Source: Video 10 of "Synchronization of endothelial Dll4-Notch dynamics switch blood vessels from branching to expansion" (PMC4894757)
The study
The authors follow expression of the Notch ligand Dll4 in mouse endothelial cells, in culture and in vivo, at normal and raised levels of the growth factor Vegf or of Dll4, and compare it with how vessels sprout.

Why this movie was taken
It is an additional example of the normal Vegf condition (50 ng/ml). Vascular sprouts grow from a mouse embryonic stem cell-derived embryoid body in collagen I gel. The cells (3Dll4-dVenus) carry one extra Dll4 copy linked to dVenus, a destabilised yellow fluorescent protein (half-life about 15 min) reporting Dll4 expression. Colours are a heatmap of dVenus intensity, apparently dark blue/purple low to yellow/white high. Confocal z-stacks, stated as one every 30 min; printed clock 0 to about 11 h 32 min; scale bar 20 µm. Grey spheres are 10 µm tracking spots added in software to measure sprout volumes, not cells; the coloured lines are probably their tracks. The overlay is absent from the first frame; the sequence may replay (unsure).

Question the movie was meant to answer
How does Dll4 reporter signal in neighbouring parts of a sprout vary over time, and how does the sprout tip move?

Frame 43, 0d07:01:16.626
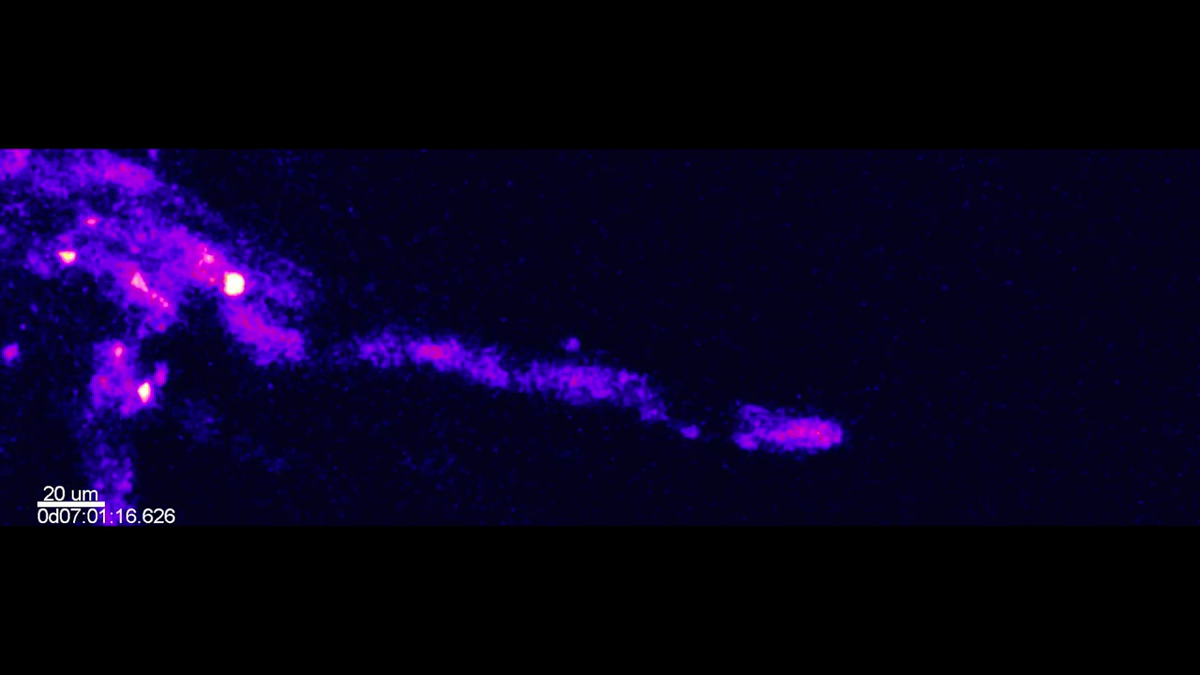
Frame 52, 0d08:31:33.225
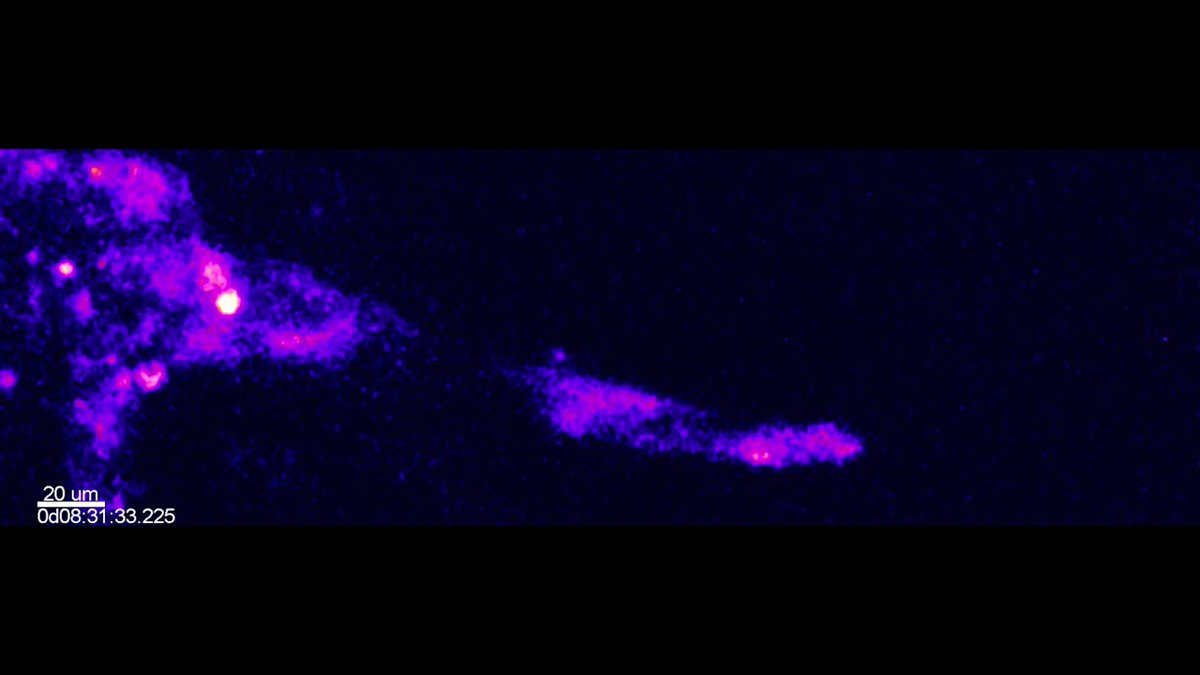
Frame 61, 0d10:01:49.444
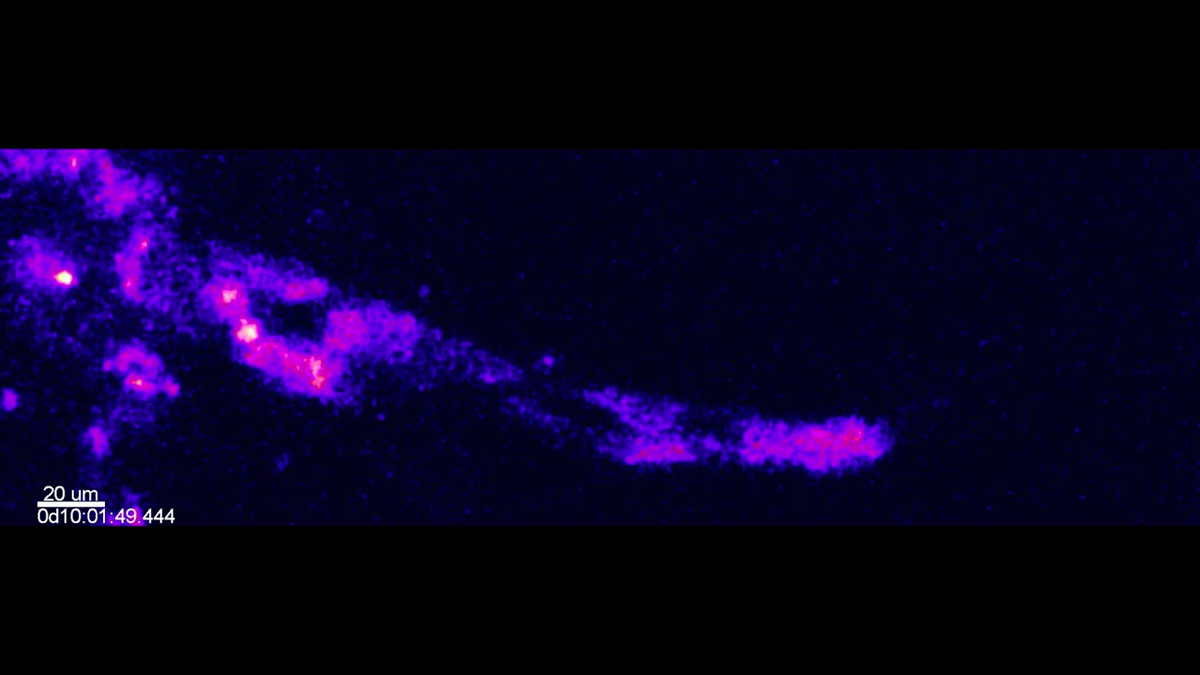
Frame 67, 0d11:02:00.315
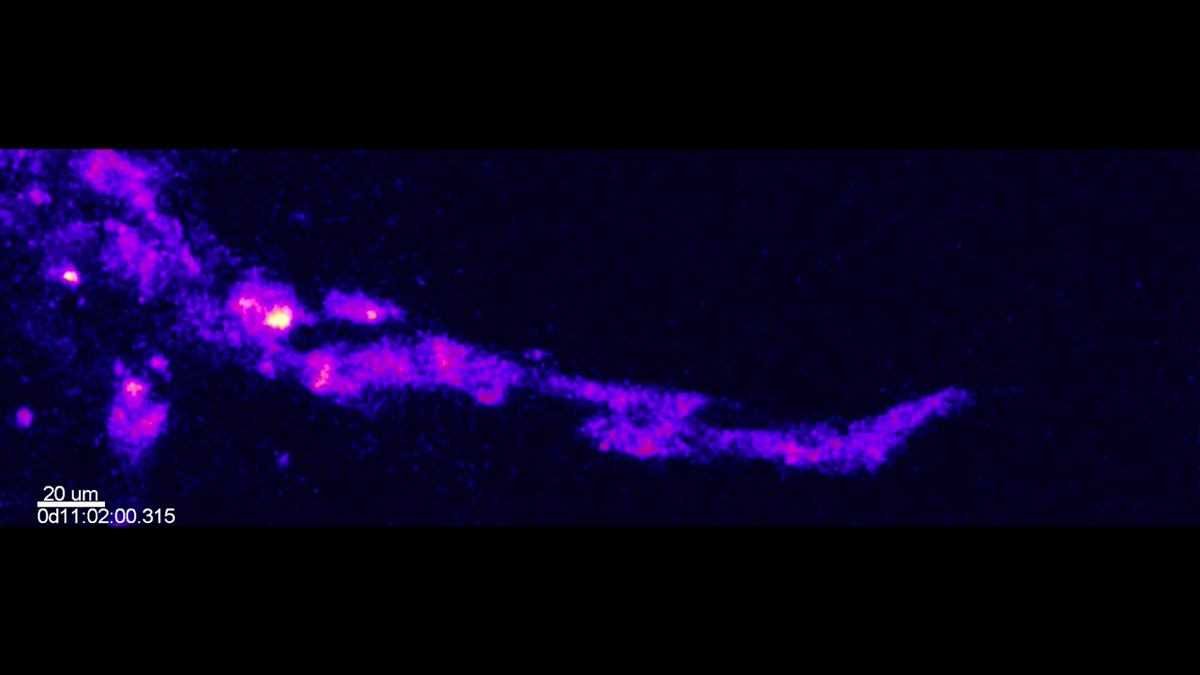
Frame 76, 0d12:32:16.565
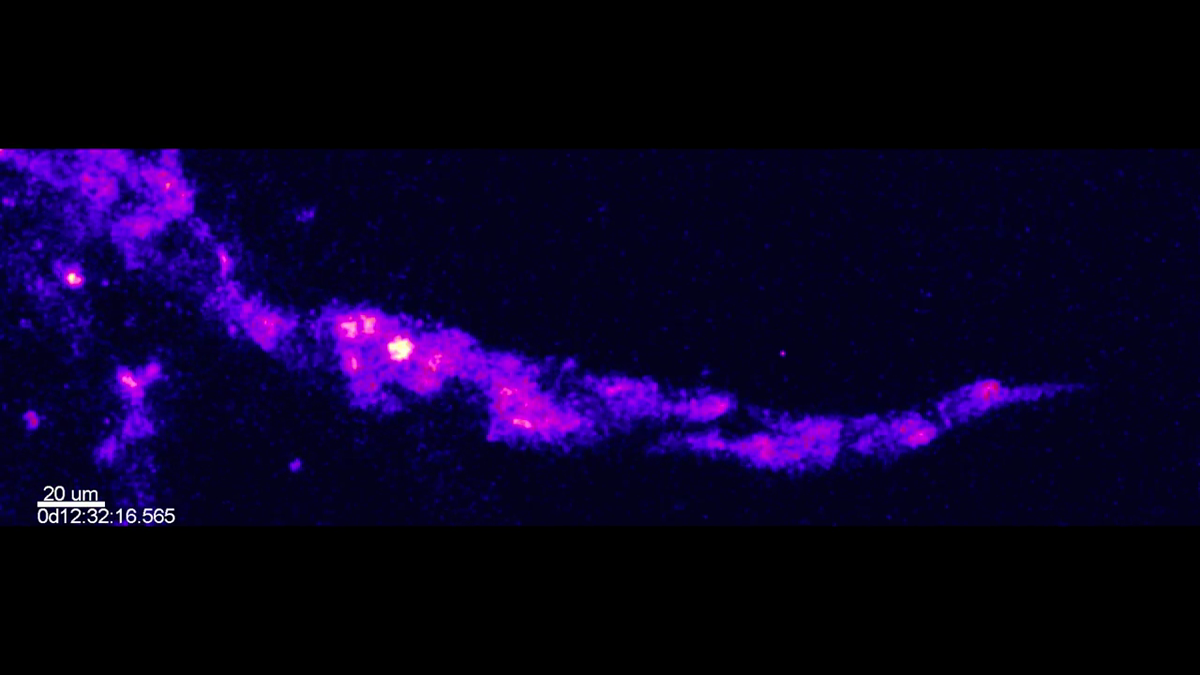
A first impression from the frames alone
The spot beside the sprout slides back toward the embryoid body while the sprout advances past it. Seen, by eye from the contact sheets: from about 5 h 31 to 11 h 02 the spot shifts roughly 10-15 µm toward the body, fairly steadily, then goes slightly forward at 11 h 32. The compact bright body cell moves little along this axis or slightly forward. Uniform drift cannot give this convergence. The notes judged the spot nearly immobile over shorter intervals. Established: sprouting endothelial cells pull on collagen in other assays. Inference: the spot may report matrix pulled rearward by the follower and base, so inchworm-like shortening could be reeling gel in as well as moving cells forward. A crawling cell fragment is the alternative.

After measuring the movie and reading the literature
Speck beside a sprout slides back, then returns
One small bright speck that lay ahead of a growing vessel sprout stayed still while the tip cell passed it, slid about 14 µm back toward the base over 5.5 hours, then moved forward to almost where it began; whether it marks the surrounding gel, and what moved it, is untested.

The tests that would make this a finding about the gel are missing or negative, so they come first. There are no beads, fibres or contractility block. The faint background beside the sprout shows no rearward motion above null. The speck's steps do not follow those of the bright base cell or the tip during the slide (r 0.13 and -0.12, n 11), though that test is weak.

What is seen is one speck in one sprout. At t1 it lies about 24 µm ahead of the visible tip, so that sprout probably did not leave it behind. For five hours it hardly moves (net -1.2 µm) although the tip cell travels past. From 5 h 31 to 11 h 02 it goes 13.6 µm toward the embryoid body, while a compact spot in the body goes 1.6 µm the other way and the bright body cell advances about 17 µm. A rigid shift in x cannot do this.

The first reader's window closed too early. After t22 the speck regains 10.9 µm in about two hours and ends near its starting x. Two other specks move forward as well, and the bright base cell surges. The trip is mostly reversible, not a lasting reeling-in of gel.

The cause is open. A passive particle pulled by nearby cells and then released or carried forward fits the order of events and is my best guess at 0.45. The follower is unlikely to be the only puller: at t18-t20 the speck is at or behind its visible rear and still slips back. No single base movement explains the slide either. The speck may instead be attached to a reporter-dim cell in the gap: a faint haze joins it to the sprout, and cells here do go dim. It may be a living fragment, since dVenus decays in minutes and the spot lasts about 14 h.

Repeats are weak. In Video 7, 1 of 3 well-tracked specks goes out and back by about 6 µm; in Video 11, 0 of 2. Three further movies were viewed but not measured.

The source paper plots reporter intensity and tip displacement, not gel movement. The motion is known in kind: endothelial stalk cells pull beads and shuffle them back and forth, and fibres return on release (PMC4763258); sprouts pull toward the base while the cell layer pushes toward the tip (PMC6946139). What would be new is the size and order, in a single unidentified speck. It is a lead for a bead experiment.

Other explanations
1) Cell-attached: the spot is a bright blob in or on a reporter-dim cell or process in the dark gap, moving as cells rearrange. About 0.32. For: a faint haze joins it to the sprout at t17-t20; after t23 it moves with the cells; cells in this system do go reporter-dim (Figure 4-figure supplement 1); no rearward gel field was found. Against: isolated at t1-t3 and keeps to the flank. 
2) Independently motile cell or fragment. About 0.15. For: it persists for ~14 h although dVenus lasts ~15 min, so it makes reporter or is autofluorescent; it brightens from t1 to t6; its steps do not follow the cells measured. Against: still for 5 h, then out and back. 
3) Stage drift, gel tilt or view change. About 0.05. Against: body objects move the other way in x over the same frames. Tilt or rotation in 3D is not fully excluded. 
4) Switching between different specks. About 0.03. Against: one continuous spot by eye from t1 to t25.

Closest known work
Nearest: PMC4763258 (passages opened). Same: beads in collagen around endothelial sprouts; tip 'pull' and 'release' with fibres returning; stalk 'pull' and 'migration-related push', beads moving with stalk cells shuffling backward and forward. Differs: real beads in 3D at 15-20 min intervals, tip pull more far-reaching than stalk pull. 
PMC6946139 (passages opened): protrusions pull toward the sprout base (1-6 µm) while the cell layer induces large displacements toward the tip; full fields over about 4 h with a drug-relaxed reference. 
PMC8044977 (passages opened): stalk cells compact collagen; no bead out-and-back in the passages read. PMC6713949 (review, passages opened): forces and deformation in the matrix. Vaeyens 2020 seen only as a reference. 
Left as new: only the size (13.6 µm), the hours-long course and the order (quiet as the tip passes, then back and forth), in 1 speck, and only if it marks gel.

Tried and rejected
Stepwise coupling of spot to bright body cell, tip and body spot: none significant. Background-speck linking: mostly dim, noise-like links, both rearward and forward; not used as a field. Masked ensemble correlation: null beside the sprout; clear only at lower left and top for t22-28 (forward 3-5 px per step). A speck far ahead at x≈1050 moved about -6 µm over t0-t8 while fading: too faint, may be focus; if real, rearward motion also occurs far ahead during the spot's quiet phase, against a purely local cause. Tip tracking in Video 11 caught the scale bar and was dropped. The first bright-cell track lost the cell after t22; the masked maximum was used, and may itself switch between bright cells. 'lowcell' correlation with the spot (x 0.43 over all steps) goes against independence, but that object changes identity.

